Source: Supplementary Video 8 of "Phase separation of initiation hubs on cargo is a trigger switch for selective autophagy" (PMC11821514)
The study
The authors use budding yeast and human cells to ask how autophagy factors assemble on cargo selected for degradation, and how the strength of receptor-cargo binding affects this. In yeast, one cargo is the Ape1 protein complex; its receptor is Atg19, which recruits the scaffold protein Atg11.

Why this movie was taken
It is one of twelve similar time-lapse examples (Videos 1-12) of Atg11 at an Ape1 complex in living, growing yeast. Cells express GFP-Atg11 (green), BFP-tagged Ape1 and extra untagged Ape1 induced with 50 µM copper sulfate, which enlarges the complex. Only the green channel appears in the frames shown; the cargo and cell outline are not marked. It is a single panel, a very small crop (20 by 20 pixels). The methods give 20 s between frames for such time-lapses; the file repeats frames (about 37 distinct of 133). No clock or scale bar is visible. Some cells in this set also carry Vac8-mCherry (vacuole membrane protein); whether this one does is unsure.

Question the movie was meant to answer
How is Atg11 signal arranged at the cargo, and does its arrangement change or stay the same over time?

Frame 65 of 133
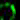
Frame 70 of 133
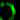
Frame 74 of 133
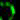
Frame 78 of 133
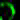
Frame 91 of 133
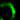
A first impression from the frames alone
The dense Atg11 domain stays at the vacuole contact while the rest of the coat turns back. Seen: the domain's peak moves along the rim into the former shoulder (frames 65-78) and stays near there through frame 121. Carried over from the notes on the wider view (Video 7), not visible in this crop: all Atg11 features first shifted about 16 degrees together, then the rest of the ring turned back about 12 degrees without the domain, which ended opposite the brightest probable Vac8 signal. Known: Vac8 binds Atg11. Inference: rocking may carry an Atg11-rich patch to a Vac8-rich site that then holds it, so the patch slips relative to the cargo coat. That would mean Atg11-Atg19 can move over Ape1 while held by the vacuole. It is one complex with small angles, and exchange of Atg11 at a fixed contact would look the same.

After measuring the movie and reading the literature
Bright Atg11 patch stays beside the yeast vacuole
In one yeast cell, the brightest patch of an autophagy protein ended up beside the vacuole and stayed there while the rest of the protein ring turned back slightly, but the relative shift is only about 0.1 micrometre, clear in this cell and matched in size in one of four others, and whether the vacuole holds the patch could not be tested.

What could not be tested comes first. The claim that the vacuole holds the patch while the cargo slides needs a mark on Ape1, time-lapse without Vac8, and bleaching at the contact. None is available. The test that could be run, the same registration in four other cells, did not support it.

What is seen, in 1 cell. The small movie is a crop of Video 7, about one minute long if the figure's 2 s spacing applies. Around frames 65-78 the ring turns about 16 degrees, the dense domain about 19, and the vacuole pattern about 8. The rest of the ring then turns back 8 degrees, ending 5 back, not 12; the vacuole shares 3 and then 1. The domain does not turn back. The distance from the domain to the opposite blob shortens from 16.3 to 15.1 pixels with scatter near 0.2, so relative movement is real, but half of it precedes the turn back. With a fixed circle centre the angular slip disappears.

What it looks like. The domain is not a rigid patch at a fixed place. It keeps approaching the Vac8 peak, loses its upper edge, and keeps its lower edge. A second domain was already at the contact, dimmed, then brightened while the shoulder drained. Redistribution, exchange or fusion on a mobile coat explains this; which one is untested.

Other cells. In 1 of 4 (Video 1) the brightest domain also fails to follow the ring late, by about 7 degrees, but the vacuole there turns with the ring and not with the domain. Video 5 has an early difference of 5-6 degrees. Videos 9 and 11 show none beyond error. Hub distances in Videos 5 and 11 drift as much as here. In Video 9 the brightest Vac8 moves and the domain does not follow. Long-lived patches at the vacuole are clear in 2 of 4.

What is known. The source paper reports that clusters at the vacuole are the brightest and least mobile and are lost without Vac8, that Atg11 but not Ape1 recovers after bleaching, and labels this very cell as fusion. Its model keeps cargo fixed. Vac8 recruiting cargo through Atg11 was published earlier. What is left as new is the separation of ring turning from domain movement, in one cell and by about 0.1 µm: a small example of behaviour already described.

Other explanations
1. Vac8 physically holds a dense patch while coat or cargo slides beneath (the reader's reading): about 10%. For: lower edge at a constant angle to the Vac8 peak; about 9 degrees between domain and ring. Against: domain-to-Vac8 distance keeps falling; in Video 1 the vacuole turned with the ring and not with the domain; in Video 9 the brightest Vac8 moves and the domain does not follow; in Video 11 the domain sits between two Vac8 peaks. Needed and not possible here: an Ape1 landmark, vac8-deleted time-lapse, bleaching at the contact.
2. Measurement effects (clipping, chroma blur, fading shoulder, tilt, choice of centre) as the whole cause of the backward step: about 20%. For: slip vanishes with a fixed centre; ring correlation falls to about 0.7 late; differences of 5-7 degrees occur in Videos 1 and 5 too. Against: the centre-free distance changes by several SD; imposed turns are recovered.
3. Rigid turning of the whole complex with its domain: does not fit the late frames of this cell, but fits Videos 9 and 11 within error.

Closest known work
Nearest: PMC11821514 (source; passages and figures opened). Same: mobile coat, brightest immobile hub at the Vac8 contact, mobile flanks, this cell shown as fusion. Left as new: only the separation of ring turning from domain movement, in one cell.
PMC12674472 (authors' summary, passages opened): hubs rearrange at the cargo-vacuole interface on a mobile receptor layer; no tracking of turning in the passages.
PMC8664900 (passages opened): Vac8 recruits the cargo complex through Atg11, and clustered Atg11 recruits Vac8 to the contact; no sliding over cargo in the passages.
PMC6899017 (passages opened): Vac8 stably anchors the assembly site through Atg13 in bulk autophagy; different link, no cargo coat slip in the passages.

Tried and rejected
My first draft said that the turn-back without the domain repeats in 0 of 4 cells; it had no registration in those cells. Running it found a difference of similar size in Video 1, so this was changed. Peak position alone jumps because of clipping. Ring-profile correlation gave opposite signs early. Two-dimensional registration still failed at time points 4 and 6, outside the groups used. Fixed-centre angles are kept as a contrary result. Chord distances: V9 steady; V11 +1.6 and V5 -1.7 px per movie, as large as here (-1.4); V1 noisy.

